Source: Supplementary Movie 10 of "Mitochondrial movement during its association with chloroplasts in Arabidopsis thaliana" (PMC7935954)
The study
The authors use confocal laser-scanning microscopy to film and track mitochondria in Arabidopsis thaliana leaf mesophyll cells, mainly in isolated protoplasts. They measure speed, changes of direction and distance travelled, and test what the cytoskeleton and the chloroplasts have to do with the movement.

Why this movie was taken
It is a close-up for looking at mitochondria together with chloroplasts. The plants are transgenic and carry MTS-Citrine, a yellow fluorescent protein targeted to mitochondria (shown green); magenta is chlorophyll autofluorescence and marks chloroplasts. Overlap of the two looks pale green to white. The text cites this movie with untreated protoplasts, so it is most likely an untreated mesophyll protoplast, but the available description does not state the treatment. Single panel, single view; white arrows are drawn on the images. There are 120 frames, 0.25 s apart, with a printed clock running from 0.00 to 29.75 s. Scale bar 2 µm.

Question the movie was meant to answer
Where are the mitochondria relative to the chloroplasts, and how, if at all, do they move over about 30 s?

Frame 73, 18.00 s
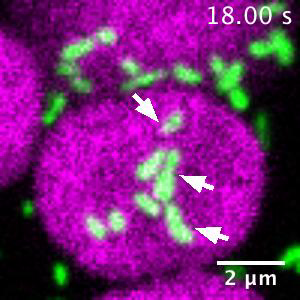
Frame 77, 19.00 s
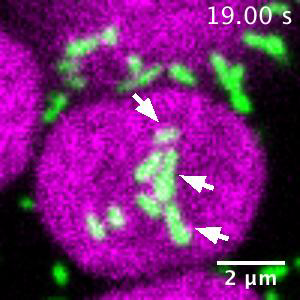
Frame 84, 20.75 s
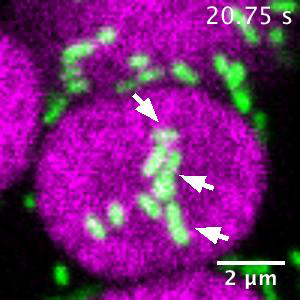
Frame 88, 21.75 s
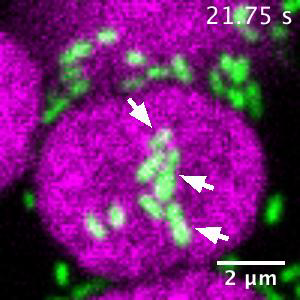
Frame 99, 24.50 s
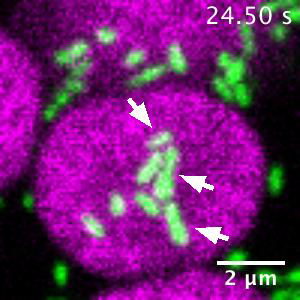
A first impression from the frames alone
A retained mitochondrion glides slowly along an almost straight line in two steps, then stops. Frames: this mitochondrion holds its place until about 17 s. It then moves about 0.2 µm by 18.5 s, pauses, and covers about 0.6-0.7 µm more between roughly 22 and 26.5 s (about 0.15 µm/s). It is nearly still from 27 s to the end. Net shift is about 1 µm with sideways deviation of only about 0.1 µm, while its partner stays and pivots. Inference: such persistence and straightness, with two similarly directed steps, is not the first expectation for undirected Brownian-type wiggling, and the speed is far below the fast runs at the rim. It may be a third mode of motion: slow motor or actin remodelling, pulling by an ER or envelope membrane connection, or guidance by a groove in the confined cytoplasm. A random walk can look straight once, so one track is weak evidence.

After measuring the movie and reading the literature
Chloroplast-bound mitochondrion glides slowly along a straight line
One mitochondrion that had only jittered on a chloroplast for 17 seconds slid about one micrometre along an almost perfectly straight line in two slow bursts; the motion is directed rather than random, but its cause was not tested and the paper already plots the track without comment.

Limits first. This is one mitochondrion in one cell, chosen by eye. No actin, myosin or ER marker was imaged with it, and too few drug-treated face mitochondria could be tracked (2) to test cause.

Mitochondria in leaf mesophyll either race through the cytoplasm or stay on a chloroplast and jitter, which the authors call wiggling. The right-hand member of a separate pair on the central chloroplast jittered for 17 s with almost no net change. It then moved 0.32 µm in 3 s, halted for 2 s, moved 0.71 µm in 5 s (0.156 µm/s) and slowed to 0.03 µm/s. Over 1.1 µm the sideways spread was 0.02 µm. Chloroplast drift was under 0.06 µm and other neighbours stayed. One correction: the partner also shifted 0.2-0.27 µm the same way at the end.

Is it random? Walks at its own early mobility never reached this displacement, and faster diffusion confined to a line predicts steps two to four times too large and almost never such persistence. Against this, 2-s sign flips give p=0.06, and 1-s flips (p=0.005) reach about 0.06 after allowing for 13 face tracks. So persistence within a burst is supported; a common direction for the two bursts is not. The distance itself is ordinary: 3 of 13 face tracks went as far in 10 s, less straight, and 1 µm net shifts are common in Fig. 2b.

Repeats. In the same cell 5 of 13 face tracks passed a looser straight-run test, 3 without suspect jumps; fixed cells gave 1 of 9, a false positive; cytochalasin 0 of 2. Movie 1 is the parent recording, and no independent untreated cell was tested.

Meaning. An actin-linked run is likeliest (about 50 %, inferred), with pulling by flow or membrane next. Earlier jitter along the same line suggests a guide. A third mode is not shown.

The paper. Fig. 1c draws this straight track without comment; the <5 µm rule counts it as wiggling; pooled displacement of chloroplast-bound mitochondria is mostly diffusive with a small directed term. Runs and pauses are standard for plant mitochondria elsewhere.

Verdict: real and directed, but a slow single example of known run-and-pause behaviour, useful mainly as a reminder that a distance cut-off can hide short directed runs. Deciding needs many face mitochondria with actin and ER markers, with and without latrunculin.

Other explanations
Passive pull by flow, ER or envelope membrane: about 25 %. For: smooth acceleration and slowing; partner later shifts the same way. Against: other neighbours stay; texture drift is small but weakly measured. Untested without markers.
Diffusion along a groove or thin cytoplasmic layer: about 12 %. For: early jitter along the same axis; 2-s sign flip p=0.06. Against: 1D simulation fails on persistence and step size. A groove may guide a pulled organelle.
Simple unconfined diffusion: about 5 %; early-rate walks never reach it, faster ones are never as straight (0 of 1,500).
Separate third mode: about 5 %; speeds lie inside the paper's continuous distribution.
Drift, focus or scan artefact: <3 %. Motion lies along the slow-scan axis, probably by chance.

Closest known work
Nearest: PMC7935954 (source, opened): same track plotted; mixed directed and diffusive fit for chloroplast-bound mitochondria. New here: only the time-resolved run-pause-run, its straightness and tests against diffusion, for one organelle.
PMC13680970 (opened, passages): N. benthamiana epidermis; mitochondria alternate linear runs and wiggling pauses, and myosin Boosters raise wiggling speed. Same kind of behaviour; other cell type, no chloroplast-face run.
PMC13012880 (opened, passages): Arabidopsis mesophyll mitochondria slower and less linear than epidermal; no slow run during chloroplast association.
PMC4911103 (search abstract only, a lead): cp-actin on the chloroplast envelope; not shown to carry mitochondria.

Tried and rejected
Drift, focus and bleaching. Movie 1 as an independent repeat (same recording). Movie 7 as independent of Movie 5 (same chloroplast). Two straight automatic tracks under cytochalasin: probably sliding along rods or swaps, no glide visible. Magenta under start and end of path as a groove test: no change following the organelle. Displacement alone as evidence: common. One-dimensional diffusion at several mobilities: does not reproduce persistence. Two bursts in one direction as evidence: p=0.063.

